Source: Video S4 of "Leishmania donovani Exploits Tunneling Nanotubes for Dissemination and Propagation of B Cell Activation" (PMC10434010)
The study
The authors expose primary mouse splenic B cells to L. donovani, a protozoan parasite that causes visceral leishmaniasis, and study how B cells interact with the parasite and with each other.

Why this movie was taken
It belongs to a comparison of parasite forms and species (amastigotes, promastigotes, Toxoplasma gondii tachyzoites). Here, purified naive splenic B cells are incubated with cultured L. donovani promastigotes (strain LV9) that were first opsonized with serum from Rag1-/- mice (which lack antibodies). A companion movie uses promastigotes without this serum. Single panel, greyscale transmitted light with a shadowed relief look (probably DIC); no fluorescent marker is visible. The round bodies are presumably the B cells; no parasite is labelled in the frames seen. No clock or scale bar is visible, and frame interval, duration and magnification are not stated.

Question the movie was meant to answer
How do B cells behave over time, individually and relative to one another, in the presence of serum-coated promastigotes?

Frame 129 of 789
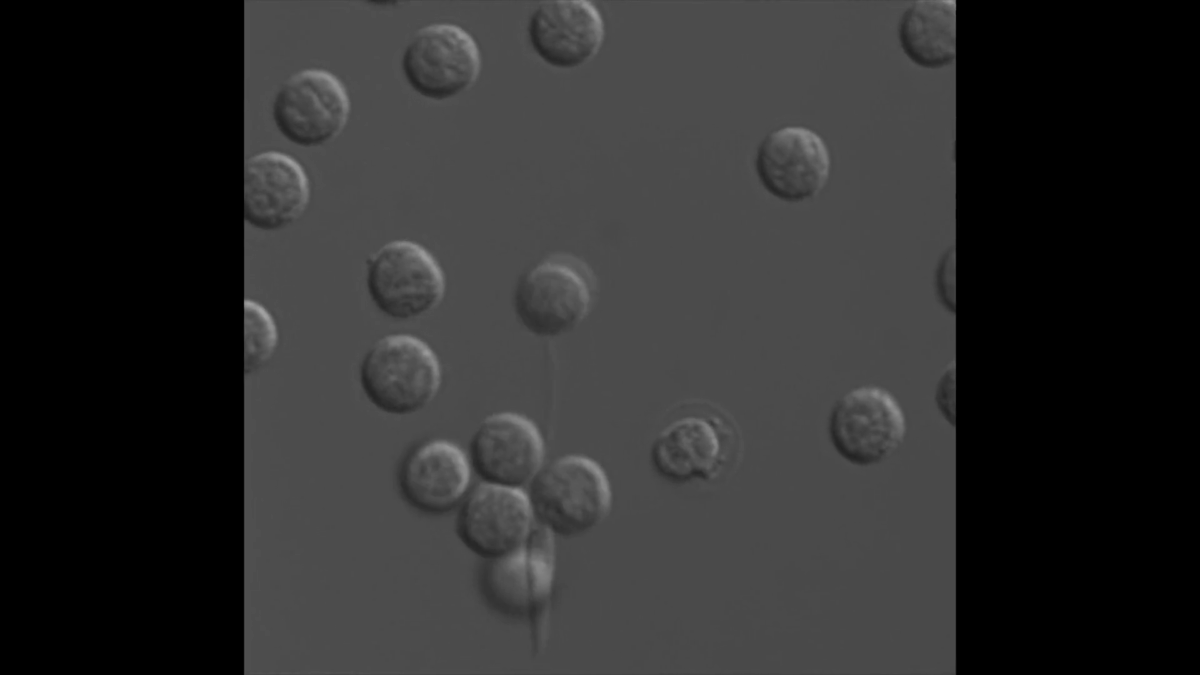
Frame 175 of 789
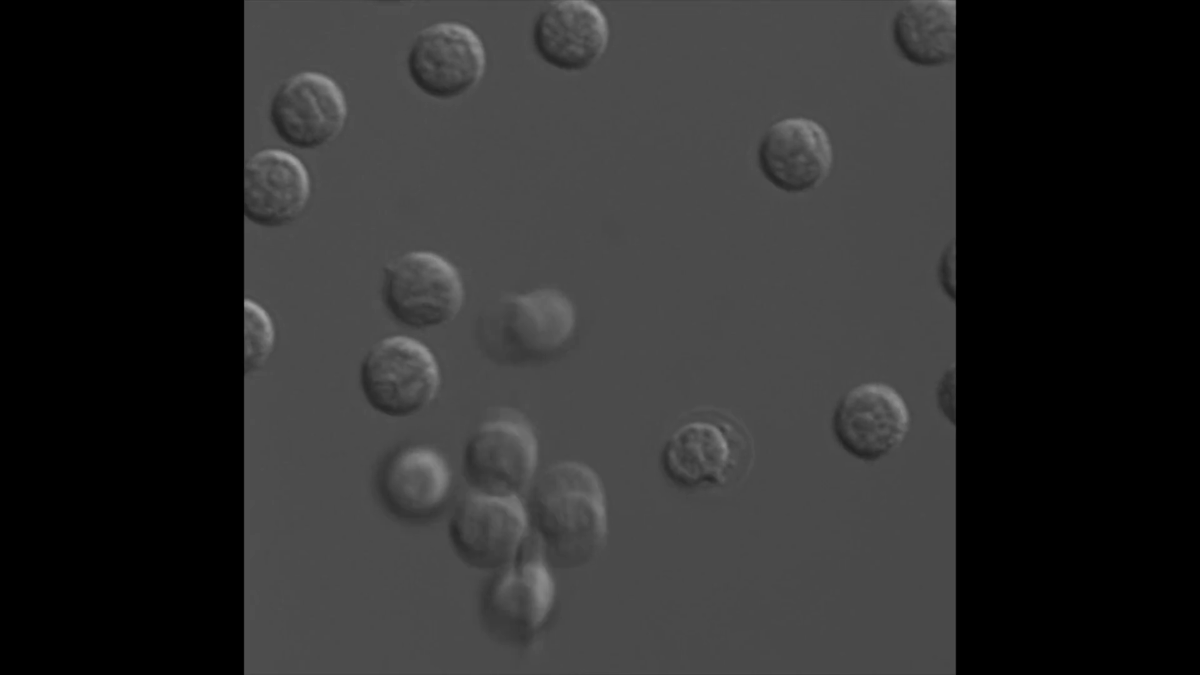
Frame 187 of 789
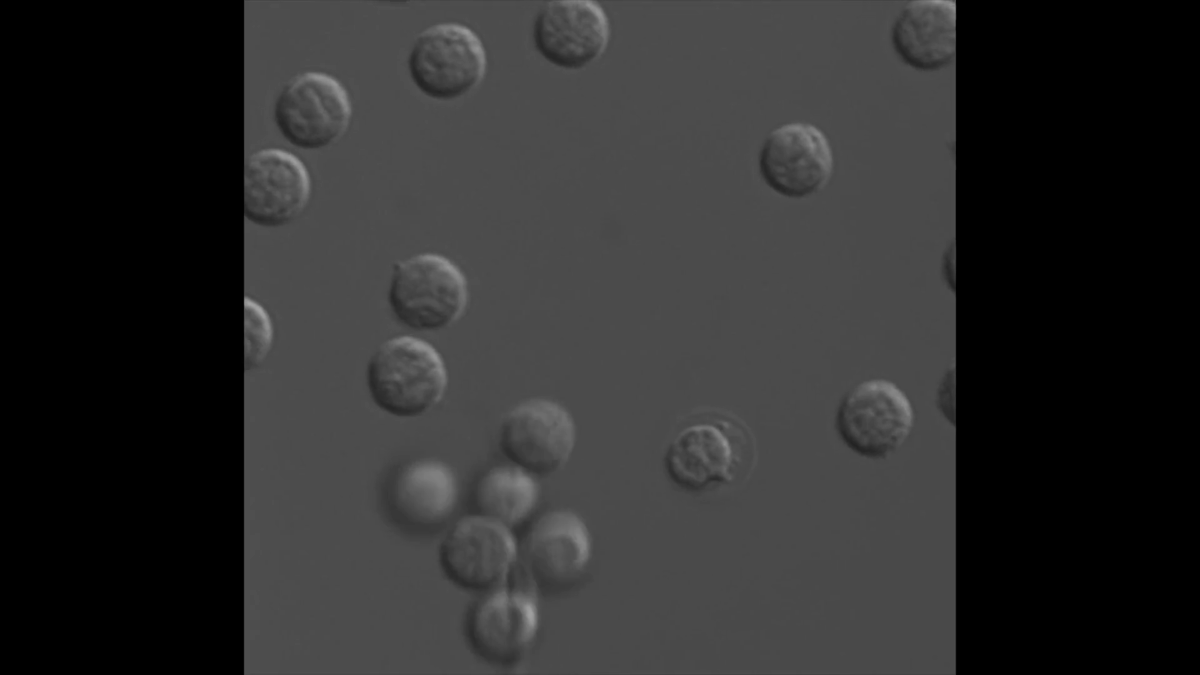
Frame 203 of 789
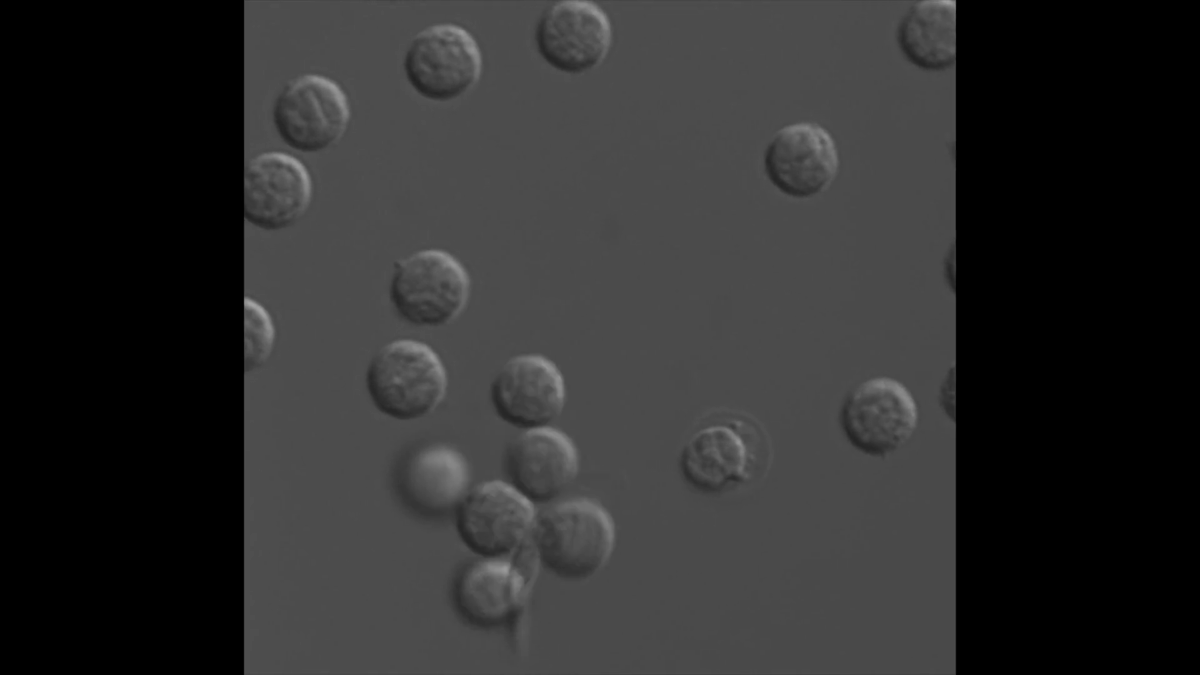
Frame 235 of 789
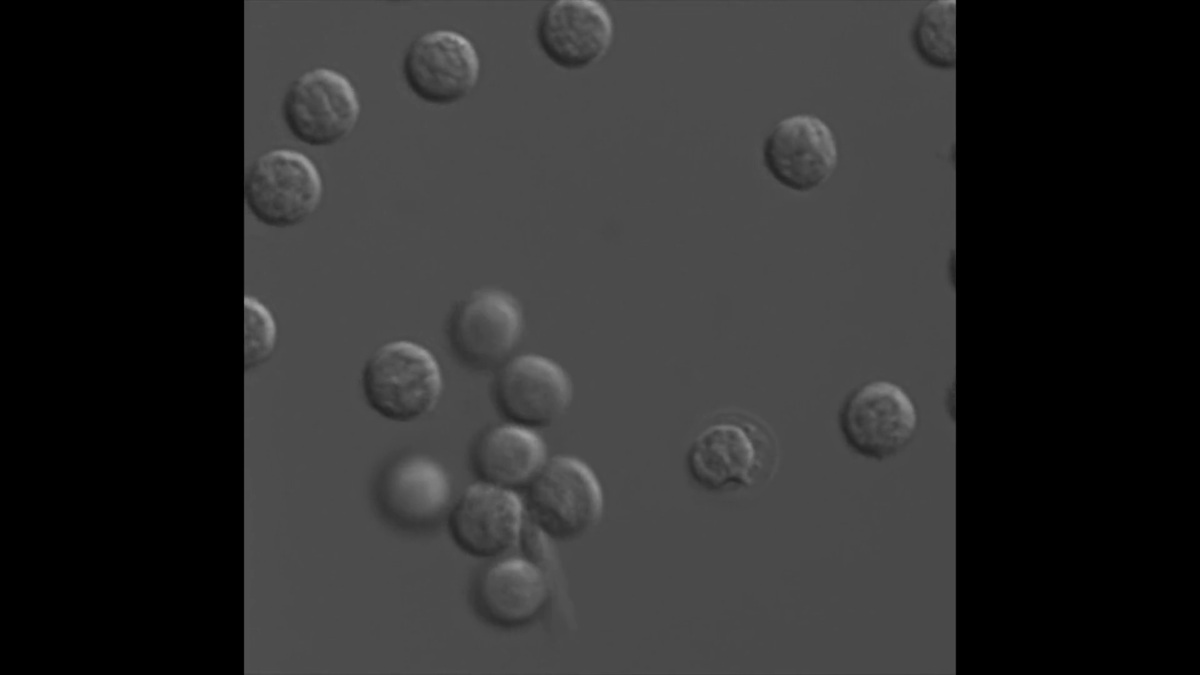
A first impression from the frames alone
B cells accumulate at the presumed flagellar end of one promastigote while the rear stays mostly bare. Seen: three to five B cells group around the end from which the filament emerges, while the tapered rear projects past the lowest cell and holds nothing at its tip (203, 251, 337, 365, 525). Inference: the adhesive ligand or deposited complement may be denser on the flagellum and its base, or beating may bring more cells to that end. Only the lowest B cell lies alongside the body, so the bias is strong but not absolute. Polarized adhesion is not explained by the background and could mean that B cells handle a specific region of the parasite.

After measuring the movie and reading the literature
B cells surround a parasite's middle, not one tip
Five immune B cells gather around the middle of one serum-coated Leishmania parasite, from its body to the base of its whip-like flagellum, and one clear newcomer arrives at the flagellum, but this single parasite cannot show that one end is stickier.

A Leishmania promastigote has a spindle body, a tapered rear and one flagellum at its front. The first reader saw B cells crowding the flagellar end of one serum-coated parasite and suggested polarized adhesion. The tests this needs (many parasites, equal encounter at both ends, C3 and flagellar labels, a usable no-serum control) cannot be run in these movies. The scene is real; the preference is not established.

The tapered tip carries no cell, and a filament leaves the cluster opposite it, surviving frame averaging. A free promastigote in companion movie s0006 has the same plan, with the flagellum on the broad end, so the polarity is probably read correctly.

In the calm stretches 421-445 and 597-615 the visible parasite is about 352 px long, with five cells centred 60-216 px from the rear tip. The uncovered rear is 23-30 px; the uncovered distal flagellum is 99-130 px. Using a body length scaled from s0006, three of five cells lie on the body and two near the flagellar base. Over the whole length there is no shift toward the flagellum. Over the body alone there is one: four of five cells lie in front of its midpoint. These are hand landmarks on one parasite, and contact is not proved for every cell. Five cells cannot exclude a preference.

Arrival is one-sided. At 125-151 the filament reaches an outside cell, which joins the cluster irregularly by 187, its identity uncertain at 159-167. Other cells are swung and exchanged on that side at 259-361. None was seen arriving at the rear. In s0006 one promastigote's flagellum touches a B cell. But supply was unequal: the nearest outside cell was 0.7-1.8 diameters from the filament end and 2.5-2.9 from the rear, which lies under one diameter from the image edge. Two of the near cells at 351 may already be flagellum-bound, and at 607 only the nearest cell differs.

The likeliest account, at about 55%, is adhesion over much of the surface with unequal supply; a stickier front and simple packing remain open. That the filament is a flagellum, that complement is the glue and that beating pulls cells in are all inferred.

The source passages found, and Fig. S2b, report clustering and nanotube-like structures, not contact position. Flagellar contact is already described for amoebae and phagocytes, with mixed findings on polarity. What remains is a B-cell instance, and a caution that unlabelled filaments here may be flagella.

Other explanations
1. Stickier flagellum or anterior body (the reader's inference; denser ligand or complement): about 20%. For: 4 of 5 cells lie in front of the body midpoint, none sits on the rear tip, and flagellum contact is seen in 2 parasites in 2 movies. Against: 99-130 px of distal flagellum stay bare at 421-615, and the two ends did not have equal supply. No C3 label.
2. Steric packing: round cells pack best around the middle of a thin rod and a tapered tip offers little contact: about 18% as main cause. For: compact 2+2+1 packing. Against: does not explain arrival on one side.
3. The filament is a B-cell protrusion (TNT-like): about 5%. For: the paper describes these with opsonized promastigotes. Against: it lies on the parasite axis with the same total length twice (352 px), and in s0006 frame 141 such a filament is continuous with a promastigote's broad end.
4. Optical artefact or splice: about 2%. Registered averages keep the filament and bystanders stay continuous.

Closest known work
Nearest: PMC13282119 (passages opened): L. amazonensis promastigotes contact Acanthamoeba primarily via the flagellum, and it states that the same occurs with mononuclear phagocytes. Same: flagellar contact. Different: other host, no serum coat.
PMC12233823 (passages opened): its introduction reviews mixed evidence on polarity in phagocyte uptake: flagellum making contact in some studies, posterior-first or both ends in others. Different: phagocytes and uptake.
PMC9024700 (passages opened): review; flagellum at the anterior tip, used for attachment to host membranes.
PMC2903471 and PMC8001596 (not opened, listed): opsonin and leukocyte binding; complement-opsonized carriers binding B cells via CR1/2.
PMC10434010 (source, passages opened): clustering by opsonized promastigotes.
Left as new: only that the host cell touched by the flagellum is a B cell and that several B cells are held around one promastigote's body and flagellar base (n = 1).

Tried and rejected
Automatic tracking of the caught cell lost it (minimum correlation 0.53), so hand-read positions were used. The first s0006 contrast stretch hid the parasite and was redone. s0003 was inspected for contact sites without serum but could not be counted. The s0006 rosette was not used as evidence for rear binding because its poles cannot be read. No time or length scale is given, so distances are in pixels or cell diameters.

